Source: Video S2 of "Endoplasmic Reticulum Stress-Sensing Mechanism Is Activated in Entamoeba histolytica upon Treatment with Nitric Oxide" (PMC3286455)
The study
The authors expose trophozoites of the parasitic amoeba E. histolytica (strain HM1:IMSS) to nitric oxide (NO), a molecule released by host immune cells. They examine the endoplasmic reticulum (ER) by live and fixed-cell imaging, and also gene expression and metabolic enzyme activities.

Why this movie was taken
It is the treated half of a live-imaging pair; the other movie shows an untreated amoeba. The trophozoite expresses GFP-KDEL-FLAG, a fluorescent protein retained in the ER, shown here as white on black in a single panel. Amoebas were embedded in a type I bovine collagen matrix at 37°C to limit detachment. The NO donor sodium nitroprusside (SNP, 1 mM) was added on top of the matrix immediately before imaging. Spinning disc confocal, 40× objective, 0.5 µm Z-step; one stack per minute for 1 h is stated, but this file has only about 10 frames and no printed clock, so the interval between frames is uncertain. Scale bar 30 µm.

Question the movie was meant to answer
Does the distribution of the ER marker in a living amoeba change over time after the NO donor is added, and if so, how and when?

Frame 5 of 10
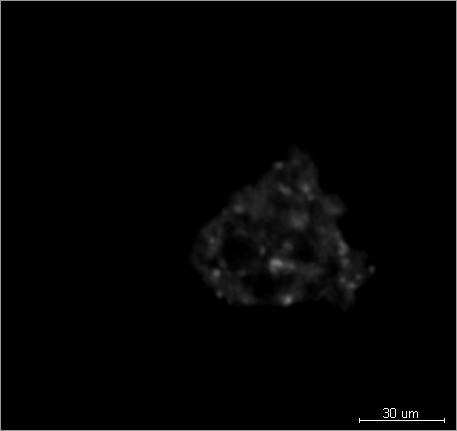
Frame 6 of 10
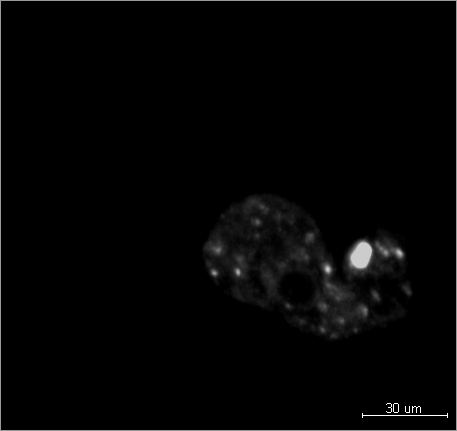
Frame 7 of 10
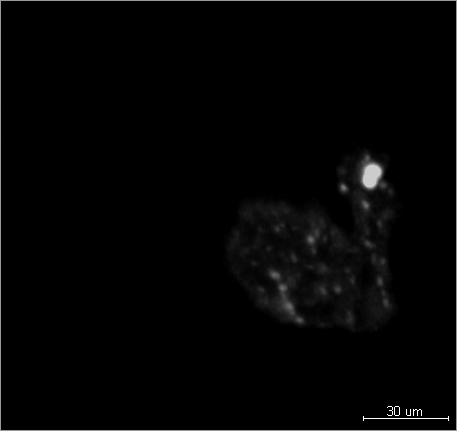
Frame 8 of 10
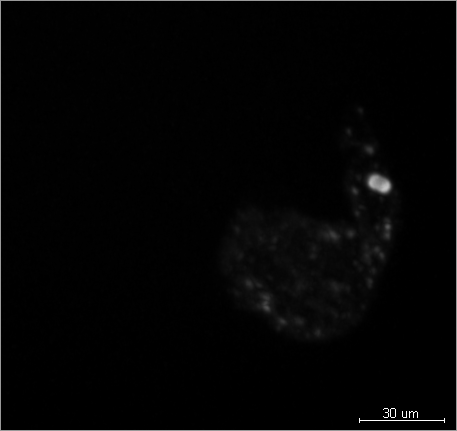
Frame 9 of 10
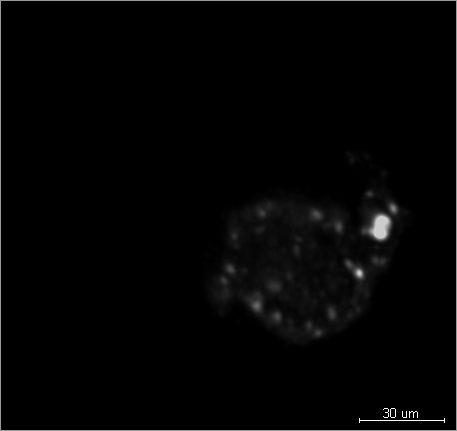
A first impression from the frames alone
ER marker changes from a continuous mesh to separate grains that persist through large shape changes. Seen: frames 1-4 show a mottled mesh around rounded gaps. Grains begin to stand out in frame 5, are distinct by frame 6, and remain through arm extension, withdrawal and rounding. The notes give the brightest marker as 2.5-3.6 times the typical level in frames 1-5 and 4.2-6 times in frames 6-10. The untreated amoeba reportedly stays near 2-3. Useful control inside the movie: frame 2 also contains the very bright body yet keeps a mesh, so being in that body's plane does not by itself produce grains. Inference: the ER breaks up or its lumen collapses into pockets under NO stress. This is what the study was looking for. The new part is the fairly abrupt onset (about one or two frames) and the absence of visible recovery while the cortex stays active.

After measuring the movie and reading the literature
Amoeba's ER marker gathers into bright grains
In the one treated amoeba filmed, the ER marker changes from a smooth mesh to scattered bright grains about 20 to 25 minutes after a nitric oxide donor is added and stays grainy to 45 minutes, which is the result the source paper itself reports and illustrates with this cell.

What cannot be tested comes first. This movie holds one treated amoeba. There is no second treated movie, no spent-donor control, no photobleaching, no washout and no raw stack. So repetition in live cells, nitric oxide as the cause, true separation of the grains, and reversibility are all untested here.

What is seen is clear. Entamoeba histolytica normally has an ER that looks continuous and surrounds the nucleus. With the very bright body masked, the brightest marker is 2.3-3.3 times the median in 5 of 5 early frames and 4.3-6.0 times in 5 of 5 late frames; the one untreated cell stays at 1.9-3.0 in 10 of 10 frames. Skew, which ignores gain and constant black level, rises from at most 1.35 to at least 2.42; the control never exceeds 1.77. The step remains in the cell body alone and after matched blurring. Frame 6 shows a nucleus-like void with grains, and frames 1-4 a void without them, so slice position poorly explains the first step.

Several measurements went the other way. A shared offset of 10 grey levels makes the intensity ratios overlap, because frame 8 falls below frame 4. Some pixels in frames 5-6 are clipped to zero, which may sharpen the transition. Grain density and fine-scale contrast do not tell the treated cell from the control. A void measure did not settle the plane of frames 7-10. About three quarters or more of the slice signal remains outside the bright objects, and a treated fixed cell in Figure 2B shows strand-like signal beside some blobs. 'Separate' is therefore not shown. Persistence means grains are present in each later frame, not that individual grains last.

The finding is the paper's own headline. Its text and Figure 1 legend place the change around 25 min with vesicles throughout by 45 min. Figure 1B at 0, 25 and 45 min looks like frames 1, 6 and 10 turned upside down, implying 5 min per frame and grains emerging at about 20-25 min. Fixed cells, about 30 per experiment, show more and smaller compartments for two ER markers. A 2017 review repeats it. Neurons offer the nearest tested parallel, with continuity loss and reversal measured.

The observation is real in this cell, and its reading as ER break-up is partly supported and already published. What remains is a per-frame contrast measure and an inferred clock.

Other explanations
1. Change of focal plane. For: no clear nuclear void by eye in frames 7-10, and the void measure does not settle it. Against: frame 6 shows a round nucleus-like void and grains, frames 1-4 a void without grains (the void's identity as nucleus is inferred); matched blur keeps the step. About 8% as main cause; it may add to the later rise.
2. Display scaling or black-level clipping. For: most backgrounds are 0, zero pixels in frames 5-6, overlap of the ratio at +10 offset. Against: skew, unaffected by gain or offset, still separates 5 of 5 from 5 of 5. About 6%.
3. SNP by-products, light damage or dying rather than NO. For: no spent-SNP or scavenger imaging control; cell area grows from about 2200 to 2800 µm2. Against: 1 untreated cell on the stated same schedule stays a mesh, which argues only against light. About 25% that NO is not the main cause.
4. Beaded but still connected ER. For: dim signal between grains, strands in Figure 2B. Against: separate objects in the paper's 3D model, although thresholding hides thin links. About 50%.

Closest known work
Nearest: PMC3286455 (source, opened): same cell, same onset, same persistence to 45 min, plus quantified fixed cells. Left as new: only a contrast value per frame and the inferred 5 min interval.
PMC5755502 (review, opened): restates that both ER markers fragment into small vesicles under NO in E. histolytica, citing the source.
PMC2668765 (opened): neuronal ER fission after glutamate/NMDA, with FRAP for continuity and with reversal; different cell and stimulus, and it has the tests missing here.
PMC3877135 (opened): KDEL-marked ER of E. histolytica, no NO.
Teixeira and Huston 2008 (continuous ER in E. histolytica): seen only as a citation, not opened.

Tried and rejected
Offset test with the first mask seemed to keep the groups narrowly apart; it wrongly masked a bright mesh patch in frame 4. With the corrected mask the ratio overlaps at +10, so that claim is withdrawn and skew is used instead. The first bright-body mask missed the body in frame 8 and inflated it, fixed in a check. Grain density per area and fine-scale contrast rejected for comparing cells, since the smaller control cell scores as high. Darkest-void measure rejected as a plane test. Absolute dimming not interpreted, because scaling per frame is unknown. Grain tracking not attempted across inferred 5 min gaps.

